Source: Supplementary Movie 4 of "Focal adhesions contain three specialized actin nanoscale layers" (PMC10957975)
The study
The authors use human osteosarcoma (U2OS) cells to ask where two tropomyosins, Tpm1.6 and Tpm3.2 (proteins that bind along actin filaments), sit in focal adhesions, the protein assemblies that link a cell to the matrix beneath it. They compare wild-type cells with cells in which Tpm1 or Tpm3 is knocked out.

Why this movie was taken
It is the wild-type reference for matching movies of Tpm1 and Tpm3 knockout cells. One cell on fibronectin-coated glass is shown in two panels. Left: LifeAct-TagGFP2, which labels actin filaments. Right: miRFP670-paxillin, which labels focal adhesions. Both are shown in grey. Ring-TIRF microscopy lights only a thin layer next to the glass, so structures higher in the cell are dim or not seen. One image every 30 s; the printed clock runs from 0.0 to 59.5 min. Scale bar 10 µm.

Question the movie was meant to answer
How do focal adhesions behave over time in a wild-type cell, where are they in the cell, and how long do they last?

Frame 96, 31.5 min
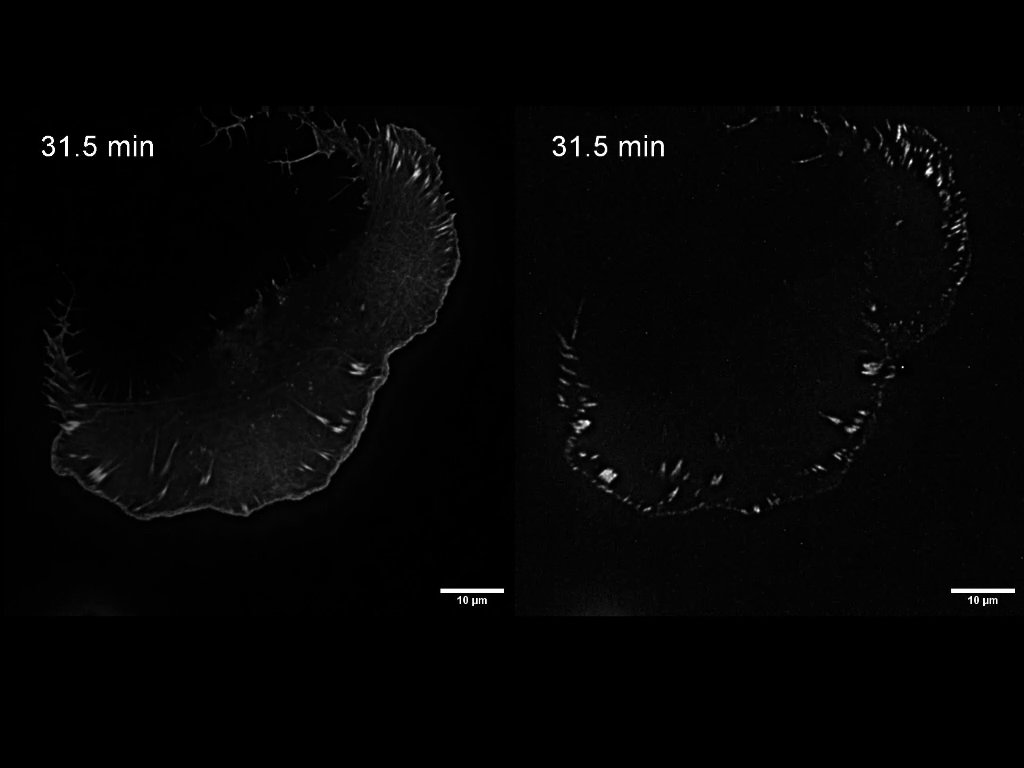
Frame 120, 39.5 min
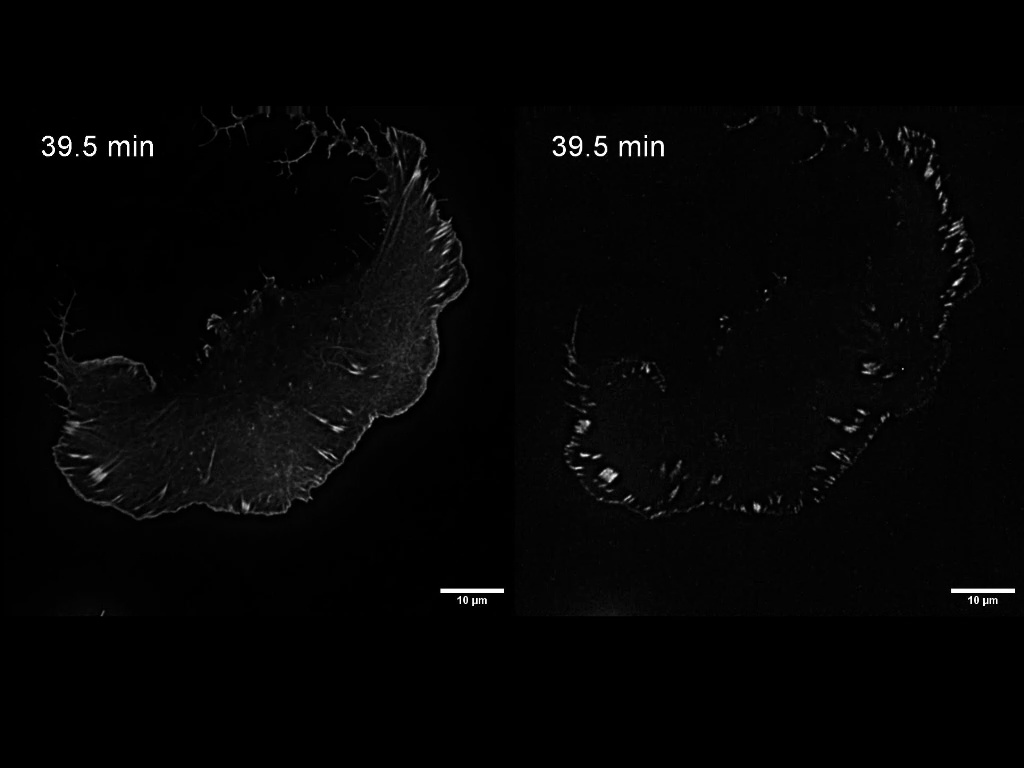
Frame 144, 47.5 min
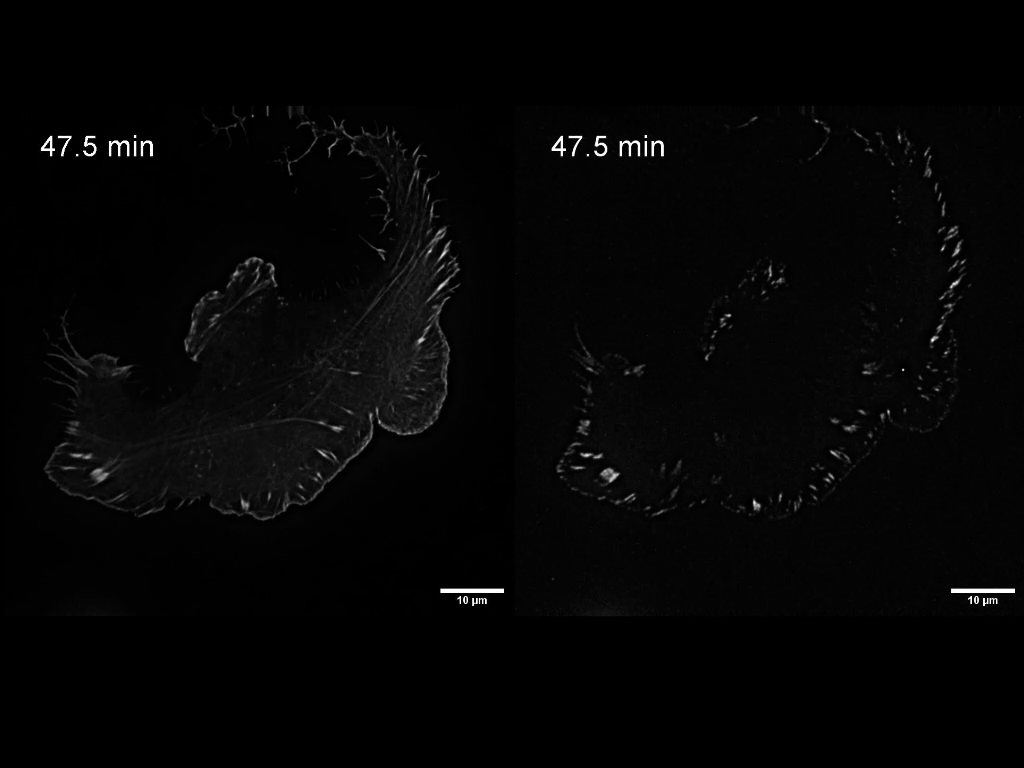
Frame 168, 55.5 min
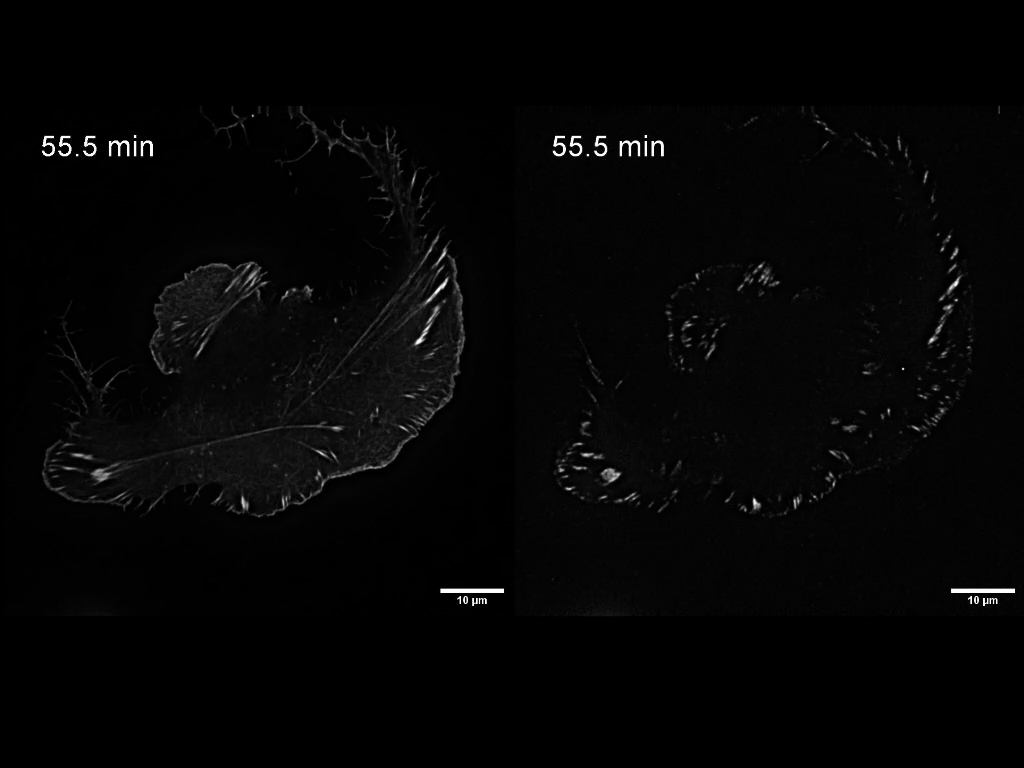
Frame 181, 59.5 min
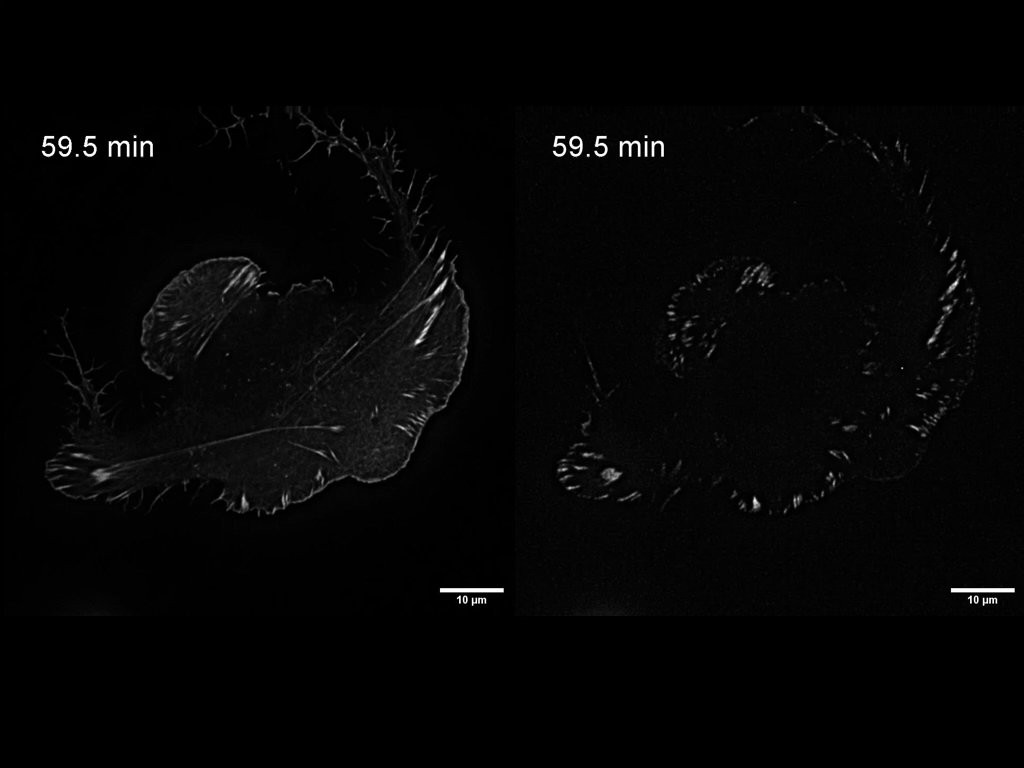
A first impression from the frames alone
A protrusion starts as several separate hooked actin tufts that merge into a sheet with its own basal bundles. Seen: small isolated actin tufts and loops sit at the inner border from about 31.5-36 min, several minutes before the sheet. They stay nearly in place beside paxillin spots, enlarge from about 41 min and fuse into one rim by 46 min. Bundles then line the base of the sheet and gather at one corner, while its outer rim fans out and gains dots. A second small protrusion repeats the patch-like start from about 53 min. Established: dorsal ruffles or pre-existing adhesions can seed lamellipodia. Inference: an overhanging cell margin may touch down at discrete points, each nucleating actin, before a continuous front forms, and the basal bundles may partly separate it mechanically from the body. TIRF shows only the part near the glass.

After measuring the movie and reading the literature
Old actin dots mark some re-spreading sites
In one cell, the hollow rear edge began to spread again from separate actin bursts that later joined into a sheet, and four of the six places where spreading began lay on small actin dots that had been there since the start of the movie, although three similar dots nearby did nothing.

The cause could not be tested: these two labels show neither integrin, clathrin nor membrane height, and there is one wild-type cell.

What is seen supports the first reader's description. On the concave inner border a sheet does not begin as one front. A hooked actin burst appears at 33-34 min, others at 35-36 min up to 11 µm away, and a fourth at 40.5 min, while two points between them stay dark until 42.5-43 min. By eye the rims meet by about 46 min and fan out; the component count cannot show this. Bundles joining the adhesion clusters appear from about 41.5 min and mark the base. Duplicates, drift and saturation do not explain it. The other two protrusions, left at 33.5 min and second at 52.5 min, each began at one site.

The tools add that small actin dots without paxillin lie here from the first frames. Four of six start sites fall on such dots. The clearest had no paxillin for 52 min, then brightened and gained paxillin at 52.5 min as the second protrusion grew from it. Early paxillin peaks lie nearer to dots than border points do, 0.78 against 2.39 µm in the median, and few shifts of the pattern match (0.016), but the peaks are clustered.

Much counts against a strong reading. Two of six starts had no dot. At a third, the mark was gone for about a minute before the burst. Three of eight dots at the border never gained paxillin. Five of twelve paxillin peaks lie 1.25 µm or more from any dot, and paxillin came clearly first at one start.

I infer local re-protrusion that favours some anchored points. The first reader's touch-down of an overhanging margin remains open: my border profile does not decide it, since its half-height point never moved and its sharpness at 31 min comes from a local peak. Random starts also remain open. Mechanical separation by bundles is untested.

Neither knockout movie shows several tufts joining; Tpm1 knockout shows one late hook. One cell each says nothing about tropomyosin.

Fig. 4e plots these late adhesions without comment. PMC10920918 already shows paxillin loading onto earlier paxillin-free contacts during respreading, and PMC4167701 shows filopodial adhesions maturing as lamellipodia overrun them. What is left is a lead from one cell: dots may bias where protrusion starts.

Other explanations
(1) Overhanging margin touching down at points, about 20%; the test (membrane height) cannot be run. For: TIRF cannot see height; inner footprint is dim. Against: T1, T2 and second-protrusion dots were in view long before; thin fibres lie outside the border. My border profile does not settle it: the 50% point stayed at 11.4-11.6 µm throughout, only the 10% point moved (4.8 to 8.9 µm), a step near 11.4 µm is visible already at 0 min, and the short 50-90% distance at 31 min (1.2 µm; 12 µm at 28 min) comes from a local bright peak. Lumen LifeAct 0.4-1.1 v 0.1-0.4 outside is slightly above, not below, background.
(2) Random excitable starts on a free edge, dots coincidental, about 20%. For: 2 of 6 starts without a dot, 3 of 8 border dots silent; PMC3914813 models it. Against: shift control; same-pixel start at 52.5 min.
(3) Artefact of drift, duplicates, saturation: under 3%.
(4) Dots are clathrin or podosome-like structures seeding actin themselves: untestable with two labels.
Mechanical separation of the sheet by basal bundles: untested; traction is not available.

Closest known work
Nearest, opened: PMC10920918. In C2C12 cells paxillin is deposited on earlier paxillin-negative integrin structures in retraction fibres and reticular adhesions as cells respread. Same: paxillin-free fixed spot gains paxillin as the border comes back. Differs: integrin was imaged there, not here; passages read do not describe protrusion starting at these spots. Left as new: only the coincidence of 4 of 6 protrusion starts with old actin dots, one cell.
PMC4167701, opened: filopodium shaft adhesions, overrun by lamellipodia, grow and colocalise with new circumferential stress fibres; accounts for adhesions on fibres and bundles at the sheet base.
PMC3914813, opened: model of lamellipodia from random nucleation amplified by branching; accounts for local starts without fixed sites.
PMC8185649, abstract only: WAVE complex at saddle curvature, expanding and self-straightening lamellipodia; may account for tufts widening and joining.

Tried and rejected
Component count as proof of fusion (internal bundles raise it). Sigma-based LifeAct onset at dotted sites (flicker gives false late onsets of 48-51 min). First left-protrusion windows were on empty ground, redone in a check. Independent-draw p (clustered peaks). Border-profile sharpness as proof against an overhang: withdrawn, see rival 1. Claims from the first version narrowed: T3 dot was not continuously visible, and silent border dots are three, not two.

